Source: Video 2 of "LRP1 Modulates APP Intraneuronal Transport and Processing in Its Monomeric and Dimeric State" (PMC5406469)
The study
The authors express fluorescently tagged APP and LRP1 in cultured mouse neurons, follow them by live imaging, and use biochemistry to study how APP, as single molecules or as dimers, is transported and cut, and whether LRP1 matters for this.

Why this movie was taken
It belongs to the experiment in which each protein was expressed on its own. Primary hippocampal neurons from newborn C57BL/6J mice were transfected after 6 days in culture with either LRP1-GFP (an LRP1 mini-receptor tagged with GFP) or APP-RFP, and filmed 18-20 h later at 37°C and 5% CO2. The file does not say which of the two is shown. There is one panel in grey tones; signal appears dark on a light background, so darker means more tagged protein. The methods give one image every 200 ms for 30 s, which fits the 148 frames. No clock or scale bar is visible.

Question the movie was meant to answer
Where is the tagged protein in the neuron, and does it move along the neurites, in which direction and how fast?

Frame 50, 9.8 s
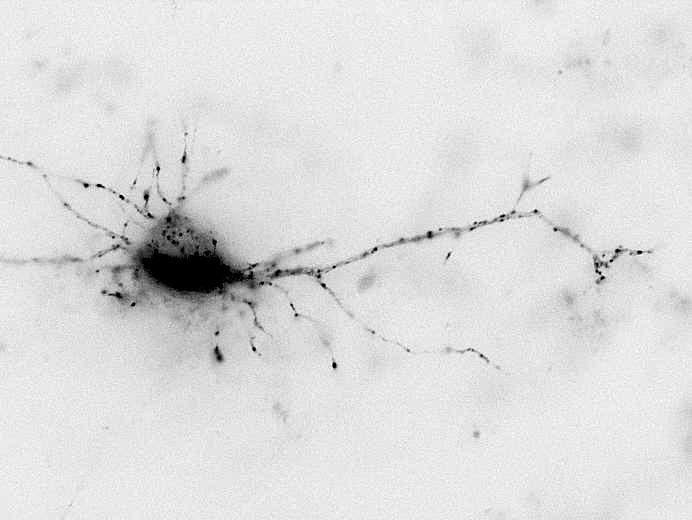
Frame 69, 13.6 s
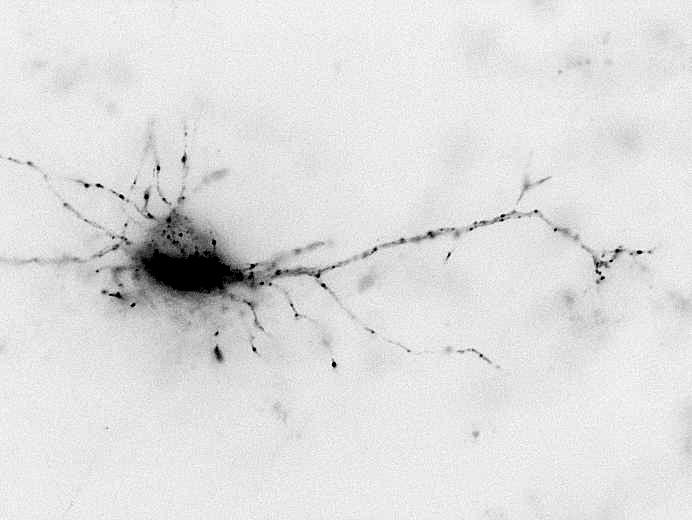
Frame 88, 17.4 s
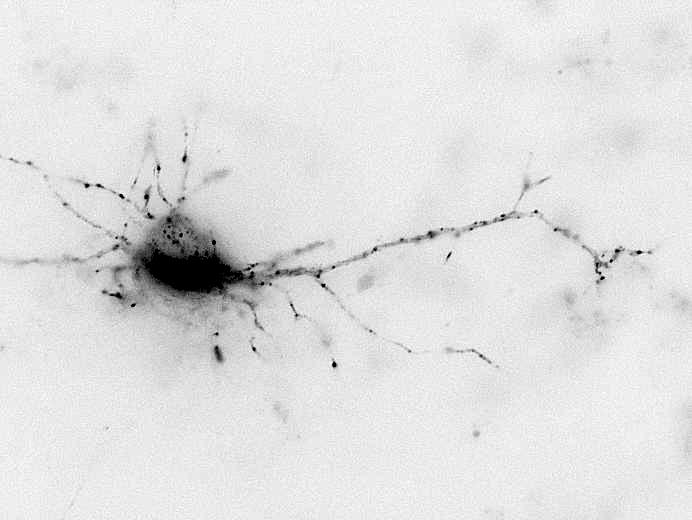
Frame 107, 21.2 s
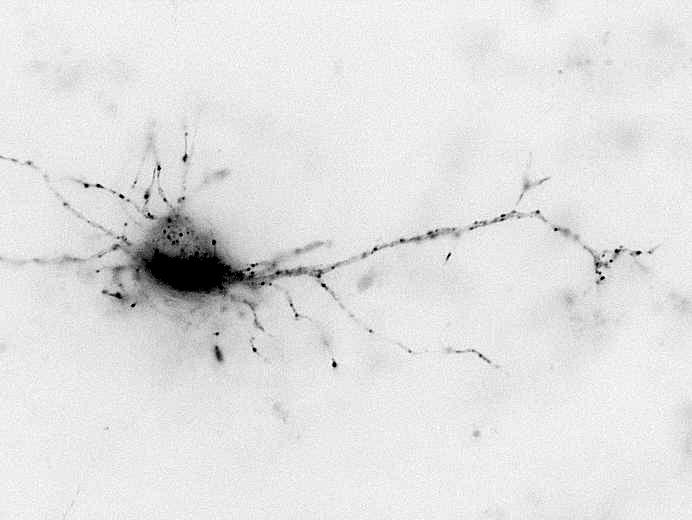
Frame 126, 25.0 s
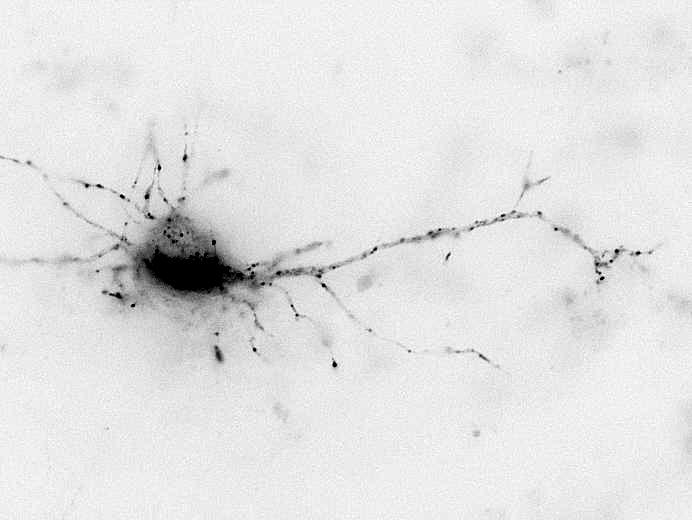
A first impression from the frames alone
A two-lobed terminal compartment coalesces into one rod within about 3 s, then slowly shortens. Seen: the terminal bead has a denser inner lobe and a broader, softer outer lobe until about 8 s. Between about 8 and 11 s these become one continuous spindle, which is a blunt rod by about 15 s. From about 24 s its inner part tapers and the body shortens. The small neighbouring bead keeps its place and sharpness, so a global focus change is unlikely. Established: late endosomes and lysosomes fuse homotypically and tubulate, and neurite tips hold mobile endosomal pools. Inference: this may be fusion of two large APP- or LRP1-positive organelles followed by tubule resorption. It could also be content remixing inside a swelling, or a tip that tilts or flattens onto the substrate. The background treats tagged protein only as moving or stationary and does not predict large stationary compartments that remodel in seconds.

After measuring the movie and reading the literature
Two bright neurite-tip lumps turn into one rod
At one nerve-process tip in one movie, two bright lumps of a tagged protein turn into a single rod without gaining or losing light, and the movie cannot tell whether organelles fused, shifted together or the tip tilted.

The tests that would decide the mechanism cannot be run: there is no z-stack, fill, organelle marker or second two-lobed terminal. Everything below rests on one event in one neuron.

Just below the cell body a short process ends in two lumps, a small sharp inner one and a larger, softer outer one. The outer is the more intense, opposite to the first report. The dip between them starts to fill near frame 40, and the main switch falls at frames 50-52, about 10 s. The outer lump dims in roughly half a second, while the gap-to-lump ratio rises from 0.7-0.77 to 1.12 over about 2.4 s. Total light stays within about 1%. Drift is under half a pixel and five other regions show no sharpness step, so this is local.

How special is it? Only moderately. Among nine beads the target has the most consistent shape step, but six of the other eight change more in absolute terms. Patch-step and abruptness tests did not single it out. No other bead was seen to go from two lobes to a rod; only one of them was inspected frame by frame. Video 1 shows gentler rearrangement of puncta at one tip, so the event repeats in none of one movie.

I tested whether a merger is needed. Keeping both original lumps rigid, and letting them move and exchange brightness, fits the rod as well as it fits a quiet window. Letting the outer lump stretch by about a fifth along the process fits better. So redistribution, probably with stretching, is my best reading at about 50%. Tilt of the tip, about 25%, would also stretch the image, conserve light and remove the faint halo that falls at the same time; constant overall length and a steady neighbouring bead speak against it. Fusion, about 15%, is possible, but an inner spot and shallow neck return from about frame 95, which complete mixing would not readily give.

A small particle travels from the neighbouring bead to the inner lump before the change. The order is seen once; a causal link is untested. The late shortening is slight.

The paper reduces such movies to moving and stationary kymograph traces. Its Figures 2, 4 and 5 and the supplement show no such event. Frog growth-cone imaging already describes vacuoles and tubules that fuse and round up within one to two minutes. What remains new is one labelled example, of unresolved mechanism.

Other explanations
1) Tip or rod tilting into the focal plane, about 25%. For: before the event the outer lobe is round, soft and intense, as an end-on rod would be; the adjacent halo drops with it (15.4 to 11.3, midpoint frame 52.9 +/- 0.9); stretch without widening is also what tilt gives; conserved widefield light does not exclude it. Against: overall length is constant and the neighbouring proximal bead does not jump. 2) Fusion of two large organelles, about 15%. For: gap fills quickly, total conserved. Against: rigid lobes with brightness exchange fit adequately; an inner spot and shallow neck return; no content marker. 3) Global focus, drift or encoding, about 3%. Against: checks. Remainder (about 7%): other local deformation of the swelling.

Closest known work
Nearest, opened by keyword passages: PMC3337222, live Xenopus growth cones: endocytic tubules 1.1-7.8 um and mostly stationary vacuoles 0.5-1.25 um; tubules and vesicles fuse with other labelled compartments and constrict to round endosomes within 1-2 min. Same: tip compartments that join and change between tubular and round in seconds to minutes. Differs: FM dye or dextran, frog spinal neurons. Left as new: only that one APP- or LRP1-labelled terminal in a mouse hippocampal neuron shows such remodelling, faster, n = 1. PMC4583221 (opened): TfR-GFP vesicles fusing with the plasma membrane and enlarged endosomes on SARA overexpression. PMC10035078 (opened) and PMC5585371 (opened): dendritic late endosomes and Rab5-CA-driven endosome fusion; no terminal merger in passages read. PMC7769939 (abstract only): maturation combines fusion and fission.

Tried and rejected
Global focus, drift and repeated frames: rejected. Integrated light as fusion-versus-tilt test: conserved, but both predict it. Single-patch step and abruptness map: did not single out the event. Shape statistic across 9 beads: target highest in z, but 6 of 8 others larger in absolute change. Rigid-slide model: not rejected, which weakens coalescence; stretching fits better. Tubule resorption as cause of late shortening: not supported, since inner dimming and a returning neck dominate. Proximal bead as inert reference: rejected, because it exchanges material and fades.

